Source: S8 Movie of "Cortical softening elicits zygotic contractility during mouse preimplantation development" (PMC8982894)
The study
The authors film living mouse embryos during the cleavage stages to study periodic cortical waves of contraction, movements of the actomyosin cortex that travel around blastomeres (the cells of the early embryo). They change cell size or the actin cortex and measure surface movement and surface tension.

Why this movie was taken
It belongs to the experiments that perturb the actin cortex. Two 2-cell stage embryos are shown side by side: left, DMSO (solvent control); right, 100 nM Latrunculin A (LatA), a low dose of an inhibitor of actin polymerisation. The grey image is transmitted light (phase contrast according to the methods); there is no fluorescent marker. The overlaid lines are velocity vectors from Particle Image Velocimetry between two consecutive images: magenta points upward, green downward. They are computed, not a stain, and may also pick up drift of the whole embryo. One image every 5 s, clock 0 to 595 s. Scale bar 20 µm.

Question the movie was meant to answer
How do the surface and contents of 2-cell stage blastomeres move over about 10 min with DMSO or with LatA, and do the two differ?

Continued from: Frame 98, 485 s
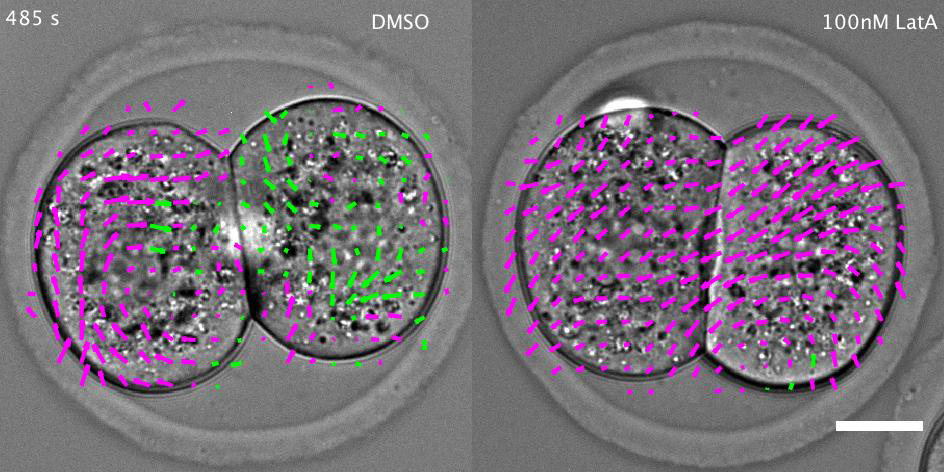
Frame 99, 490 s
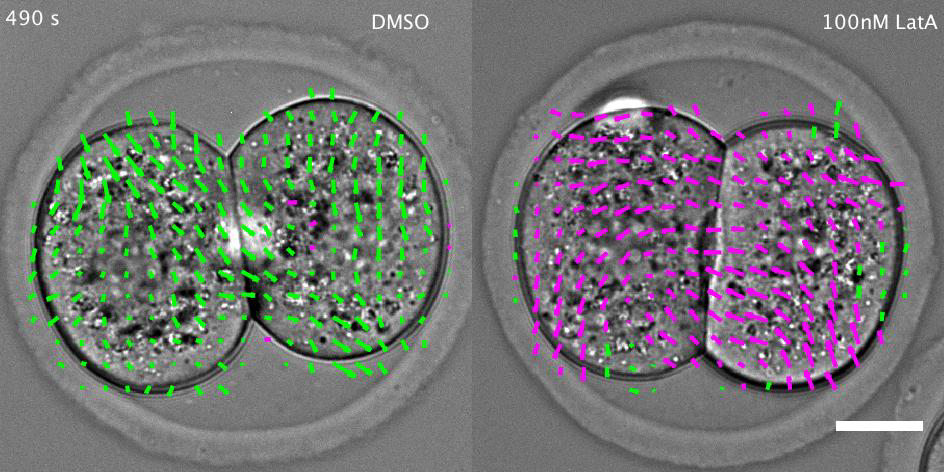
The right LatA blastomere is still being compressed. At 490 s its lower half moves up by about 0.08 µm in 5 s, three times as fast as its upper half, and its motion toward its neighbour swings from obliquely down to obliquely up. Flow crosses the contact and turns down at the left cell's lower outer flank, roughly as if the pair also turned about the left cell's lower part. Rotation alone should not make the right cell's lower half outpace its upper half. This continues the shortening seen at 480 s and repeats the unequal motion at 450 s, so a soft cortex yielding in that cell is more likely than before, though out-of-plane rolling is not excluded.

The DMSO pair stops turning and shifts together. The left cell's roll ends by 490 s, and motion runs toward the right cell's outer side in the upper halves of both cells, by about 0.03 µm in 5 s. The downward tilt of its arrows comes partly from the zona drifting down. Its upper halves move more than its lower halves, a slight turn rather than a compression, so the two embryos do not show the same gradient here.

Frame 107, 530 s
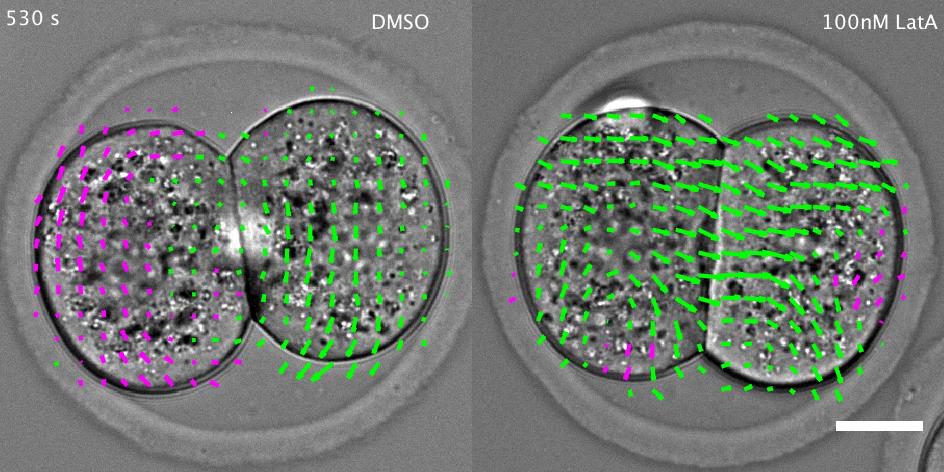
The right LatA blastomere re-expands and passes motion across the contact. Its shortening ends near 500 s, when motion is weak, and by 510 s it moves up and outward from the contact while the left cell stays nearly quiet. At 525 s the flow fans out inside the right cell and slows toward its outer flank. By 530 s both cells move outward in this direction: material beside the contact moves about 0.1 µm in 5 s and the outer flank hardly at all. The zona is still, so this is not drift, and a slowing of that size means that the right cell is narrowing across, undoing the widening that came with its contraction. Cytoplasm displaced beneath a soft cortex fits this, with out-of-plane rolling a possible part.

The DMSO pair moves from a shared shift into a turn. The left cell moves down at 505-515 s, strongest on its contact side, partly with the zona at 510 s. After mixed motion at 525 s, by 530 s the left cell's outer flank moves weakly up while the right cell moves down. One turn about the contact region explains this without separate cortical contractions.

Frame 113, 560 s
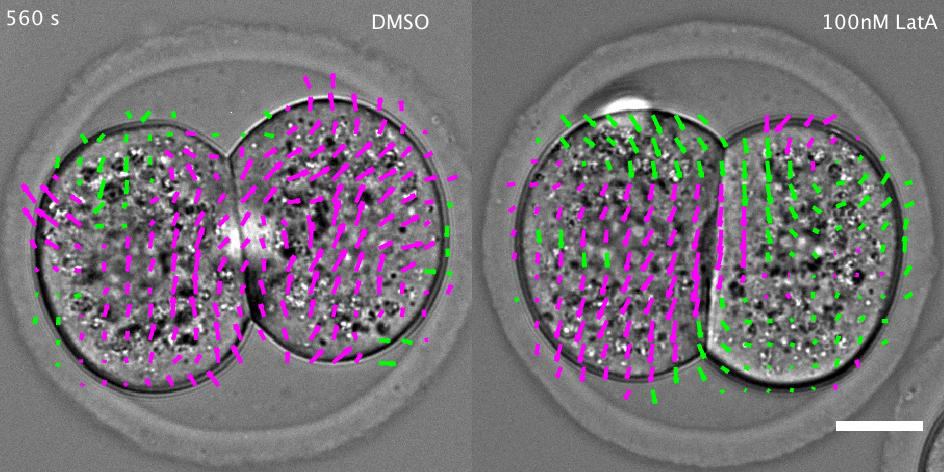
The LatA pair now turns within the zona, and this accounts for much of its motion. Around 540-545 s its left cell's outer flank moves up, both upper halves slide from the left cell into the right, and the right cell's outer flank turns down, while the lower margins barely move. This arc crosses the contact smoothly, as expected if the adhering cells turn together, but the still lower margins show that it is not a perfectly rigid rotation. Motion drops by 550 s. By 560 s the left cell and contact region move down by about 0.07 µm in 5 s while the right cell's outer part stays nearly still. The dark band along mid-contact varies without a lasting trend through the recording, so it does not report a new bowing of the interface.

In DMSO, the apparent rise of both cells at 540 s is the zona drifting up. By 560 s both cells move up within the zona by about 0.03 µm in 5 s, and the left cell also shifts slightly toward its outer side. The steps are small and shared, which fits the pair shifting rather than cortical pulling.

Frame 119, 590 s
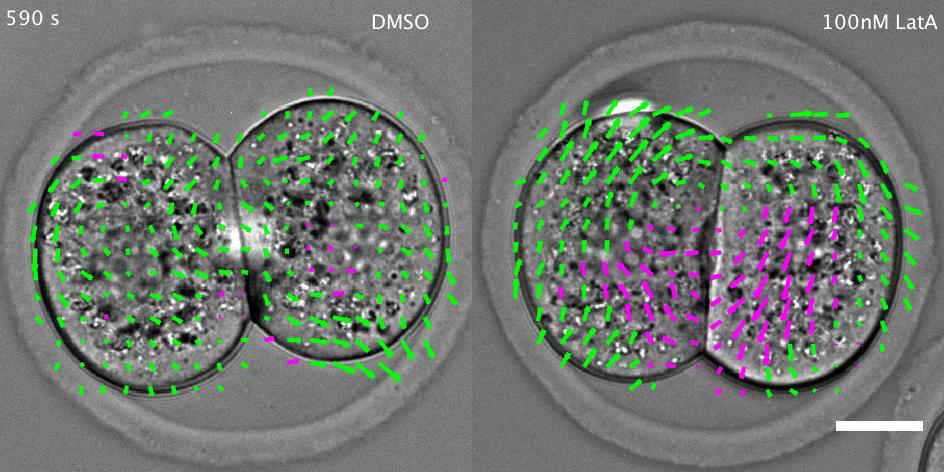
The LatA blastomeres stay the more mobile pair to the end. By 570 s both cells descend, the right cell's contact side by about 0.14 µm in 5 s, while the left cell's lower part slides toward its outer side. By 580 s motion weakens and the sideways shift that remains is partly drift of the zona; only the right cell's contact side keeps descending clearly. By 590 s the left cell moves up and the right cell down, circling a point near the contact, so the pair turns as well as deforms. Such turning can mask part of a cortical pulse, but it cannot by itself produce the unequal movement of upper and lower halves seen earlier in both LatA cells.

In DMSO, the lower part of the left cell beside the contact rises by 570 s, then the left cell moves up at 580 s while its neighbour moves slightly down. The zona rises at 580 s too, so only part of that motion is the cell's own. By 590 s motion is mostly weak. Surface and interior move together, which fits a shifting pivot better than a cortical wave.

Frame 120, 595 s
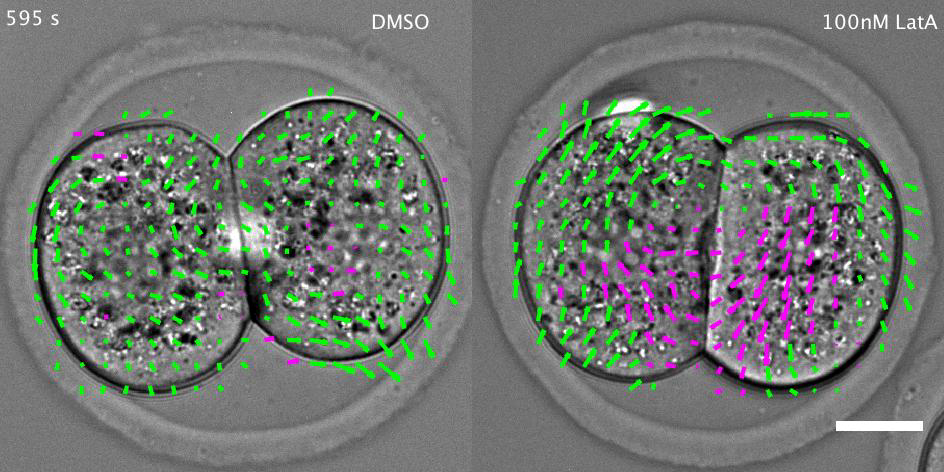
The blastomeres barely change between 590 and 595 s. The arrows repeat those at 590 s because each field is drawn on both images of the pair it compares, so they describe this one 5 s step: the left LatA cell moves up and the right one down by about 0.06 µm.

Over the whole recording, both pairs stay rounded and intact, and neither divides or collapses, so this dose leaves enough mechanical integrity to hold cell shape and contact. The pairs nevertheless differ. Both LatA cells lengthen and shorten by up to 1% or more over tens of seconds, two to three times the variation in the DMSO cells, and swing along the contact about twice as far. The two LatA cells do so out of step, which argues against rocking of the whole embryo. Their movements recur roughly every 90-100 s, but irregularly. The DMSO cells show weaker, slower motion, and much of their early shared movement belongs to the drifting zona.

A cortex weakened by LatA could yield more to myosin pulling, although tension and myosin are not seen here. No wave is followed around a cell, and one embryo per treatment cannot show that the drug made the difference.

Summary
Each 2-cell blastomere encloses its cytoplasm in an actomyosin cortex, where myosin II pulling on actin generates surface tension. Waves of cortical contraction should move the surface and drag nearby cytoplasm along. From 0 to 595 s all four blastomeres stay rounded, in contact and undivided, but the LatA cells deform repeatedly by small amounts.

In DMSO, both cells move in parallel at 0 s mainly because the whole embryo, zona included, drifts by about 0.3 µm in 20 s. Later motion is weak: shifts, slight turns and rolls of the cells in the zona, with length changes of only 0.1-0.2%. In LatA, the left cell swings down and up along the contact, descending at about 35, 160, 235, 310 and 410 s. It bulges at its outer flank near 205 s and shortens by almost 2% between 255 and 305 s. The right cell's upper margin moves out by about 1 µm near 330 s and back, and that cell shortens by about 2% near 465-500 s.

The LatA cells move out of step with each other, so rocking of the pair explains less than half of their motion. Cortical pulses in a compliant cell are the likelier main cause, with turning and rolling added.

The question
The two embryos differ. After subtracting drift of the zona, surface and contents of the LatA cells swing about twice as far along the contact as in DMSO (typically 0.10-0.14 against 0.06 µm) and deform two to three times as much. Surface and interior mostly move together. The arrows hide this difference because their lengths are scaled separately, and the two-tone code marks up and down in DMSO but sideways motion in LatA.

Motion in LatA recurs about every 85-100 s; against random motion this is supported in the left cell but not in the right. DMSO shows only weak motion near 130-190 s. An untreated 2-cell embryo from the same study moves with a period near 140 s and deforms by 0.2-0.4%, similar to LatA. So LatA clearly does not stop pulsing here and may make it larger or faster, but this DMSO embryo may simply be a quiet one. Rolling out of the image plane is not excluded, no wave could be followed around a cell, and one embryo per treatment cannot establish the drug effect.

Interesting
1. Weakening the cortex is accompanied by more movement, not less. A softer cortex could yield more to the same myosin pulling; it could also be embryo variation. Confidence in the difference between these two embryos is high, in the drug as its cause low. Many embryos filmed before, during and after washout, with micropipette tension and myosin imaging, would test it.

2. The two LatA cells move along the contact independently of each other, but shift across it together. Each cell may run its own cortical cycle while adhesion couples their sideways motion, although shared turning gives part of the latter. Confidence is moderate. Blocking E-cadherin or separating the blastomeres would show whether each cell keeps its period.

3. The LatA blastomeres share a longer, straighter contact with a shallower notch, already at 0 s. Lower tension at the free surface relative to the contact would cause this, but so would variation or orientation. Confidence is low. Contact angles in 3D from the same embryos before and after the drug would test it.

